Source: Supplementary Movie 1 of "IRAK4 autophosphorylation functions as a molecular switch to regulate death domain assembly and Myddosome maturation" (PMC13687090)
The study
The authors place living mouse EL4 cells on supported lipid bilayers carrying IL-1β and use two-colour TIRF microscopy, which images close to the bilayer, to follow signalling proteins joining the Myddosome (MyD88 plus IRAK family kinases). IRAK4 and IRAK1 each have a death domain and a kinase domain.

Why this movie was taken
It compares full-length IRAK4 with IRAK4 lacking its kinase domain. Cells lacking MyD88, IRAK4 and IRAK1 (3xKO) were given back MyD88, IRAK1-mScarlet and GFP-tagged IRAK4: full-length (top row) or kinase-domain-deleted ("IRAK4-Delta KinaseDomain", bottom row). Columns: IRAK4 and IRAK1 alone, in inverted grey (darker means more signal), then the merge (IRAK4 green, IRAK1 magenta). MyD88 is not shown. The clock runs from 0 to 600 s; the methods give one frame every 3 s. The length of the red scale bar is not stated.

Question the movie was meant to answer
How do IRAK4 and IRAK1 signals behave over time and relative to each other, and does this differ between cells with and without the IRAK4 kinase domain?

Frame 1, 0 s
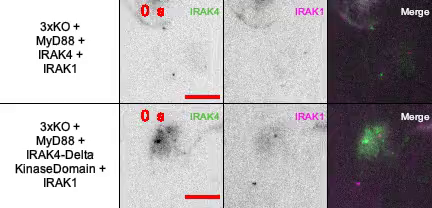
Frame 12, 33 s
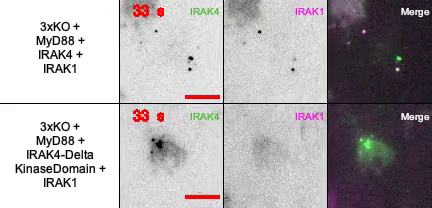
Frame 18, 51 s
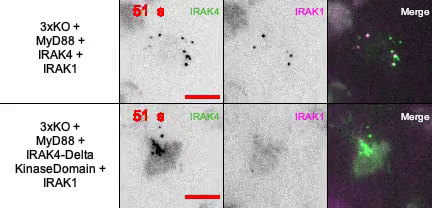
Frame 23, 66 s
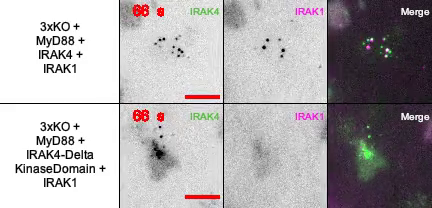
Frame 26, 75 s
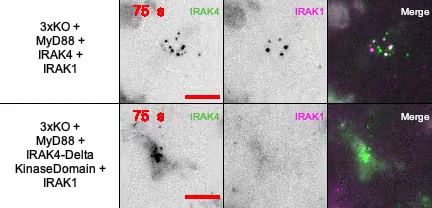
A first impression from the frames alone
Without its kinase domain IRAK4 still builds long-lived, crowded assemblies, but they hold no stable IRAK1 for ten minutes. Seen: IRAK4 puncta are distinct within seconds and persist to 600 s, while IRAK1 under them stays diffuse. In the full-length cell many IRAK4 puncta carry IRAK1. Established: IRAK4 docks to MyD88 and IRAK1 through death domains, so the docking surface should still be present. Inference: death-domain docking alone does not retain IRAK1 at a visible level; IRAK4 catalysis or a kinase-domain contact stabilises it. Even dense packing at 354-360 s does not compensate. This is the direct answer to the stated question. One cell per condition, and IRAK1 expression is not matched.

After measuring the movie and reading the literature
Without its kinase domain, IRAK4 fails to hold IRAK1
In one filmed cell, clusters of IRAK4 lacking its kinase domain were present for ten minutes but almost never collected visible IRAK1 (13 of 1996 spot detections, against 762 of 1451 in one normal cell), which is what the authors made the movie to show and have measured in their paper.

Two tests could not be made: IRAK1 expression cannot be matched from display panels, and no movie opened pairs kinase-deleted IRAK4 with kinase-deleted IRAK1. The claim therefore covers one cell per condition.

Within that limit the observation is sound. In the full-length cell 762 of 1451 IRAK4 puncta detections carry IRAK1; in the kinase-deleted cell 13 of 1996 do, with 6 at displaced positions. IRAK1 tracks longer than 30 s number 21 of 91 and 0 of 70, while IRAK4 tracks that long number 33 of 101 and 59 of 164. The absence is not blindness: spots of full-length brightness were recovered 391 times in 394, half-bright 334, but quarter-bright only 67.

Some measurements temper it. A small average IRAK1 excess remains (3 levels against 39), but it is broad and fades from 6.1 to 0.6. Packing at 354-360 s is not exceptional. The population of puncta lasts ten minutes; the longest single track is 468 s. Half of the full-length detections also lack IRAK1.

The inference is partly right. Other movies, again one cell each, point to kinase function: kinase-dead IRAK4 is positive in 12 of 1548 detections, human D329A in 78 of 1537, and the phosphomimetic loop on D329A restores 2062 of 2773. But IRAK1 lacking its own kinase domain joins full-length IRAK4 in 1451 of 2940, so blaming weak death-domain docking is too wide. The authors' model is that IRAK1 is autoinhibited until phosphorylated IRAK4 engages it, worded cautiously. With kinase-deleted IRAK4, IRAK2 and IRAK3 are still positive in about 15%, so a near-complete block is claimed for IRAK1 only.

The main rival is unequal IRAK1 expression: these lines were sorted as GFP/mScarlet positive without stated matching, and diffuse IRAK1 is somewhat lower in the kinase-deleted cell. The paper's replicates and the point mutants argue against it.

Nothing here is new. The movie's title states the result, and Fig. 1e-g reports 5.36% versus 0.80% stable colocalisation. Supplementary Fig. 1 shows unchanged IRAK4 lifetime and size; Supplementary Fig. 4 shows loss of IRAK1 with inhibitor, with a faint co-IP band remaining. The main-figure images were unavailable. The review file says the kinase-deleted cell replaced an earlier example, and the full-length cell reappears in Movie 2. De Nardo 2018 reported lasting scaffolds without kinase activity but argued IRAK4 still tethers IRAK1.

Verdict: a true observation that is the source paper's first result; low interest for this scan.

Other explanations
R1. Less or no IRAK1-mScarlet in the dKD cell (about 8% as main cause). For: one cell per row; 3xKO lines were sorted as GFP/mScarlet positive without stated matching; diffuse IRAK1 is lower (+28 vs +40, different display scaling possible). Against: diffuse signal is present, though bleed-through or autofluorescence could feed it; paper replicates; two kinase-dead cells agree.
R2. Detection or display artefact (about 2%). For: spins at a quarter of FL brightness recovered 67/394. Against: 391/394 at full brightness, 334/394 at half; mean excess 3 vs 39.
R3. dKD puncta are non-specific or too small (about 2%). For: a reviewer saw smaller dKD puncta in the original movie; MyD88 is not shown. Against: paper reports equal MyD88-IRAK4 size and lifetime; bright dKD puncta stay IRAK1-negative.
R4. IRAK1 visits and leaves or is degraded (about 3%). For: nine one-frame coincidences; faster visits than 3 s are invisible; a faint IRAK1 band survives inhibitor in Supplementary Fig. 4f. Against: displaced control gives 6 detections.
R5. IRAK1 bleaching (below 1%). For: the dKD residue falls 6.1 to 0.6. Against: dKD puncta are IRAK1-poor from 0 s, when FL is already 50% positive.

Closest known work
Nearest: PMC13687090 (source; opened): same experiment, same conclusion, replicated. Left as new: only this cell's counts and the lack of rescue by crowding.
PMC6166714 (De Nardo 2018; opened, passages): kinase-dead or inhibited IRAK4 still builds Myddosomes, which are more stable. Differs: TLR-stimulated macrophages, lysate immunoprecipitation, no kinase-domain deletion in the passages read; it argues IRAK4 tethers MyD88 and IRAK1 independently of kinase activity, which goes against the present reading for IRAK1.
PMC8105725 (Deliz-Aguirre 2021; opened, passages): same imaging assay, MyD88 oligomers recruit IRAK4 then IRAK1; no kinase-deleted IRAK4 in the passages read.
PMC5460469, PMC7955167: not opened, search abstracts only.

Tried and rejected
354-360 s as a special crowding event: rejected, ranks 7th-22nd, peak at 210 s. Neighbour counts as the only crowding measure: merged spots lower them (0.76 at 348-366 s), so area was added. Nine one-frame IRAK1 coincidences as real visits: not distinguishable from displaced control. dKD residue as GFP bleed-through or weak occupancy: neither shown; it is spatially broad, outlasts a 40-frame time shift at 1.2, correlates weakly with IRAK4 (r = 0.10) and fades, more like a diffuse contact-zone signal (inference). Movie 2 WT as an independent repeat: rejected, same cell. IRAK2/3 detections as stable recruitment: not claimed, mean excess 4-6 levels. Movie 6 inhibitor contrast as strong evidence: not claimed, MyD88 puncta differ 25 vs 6.

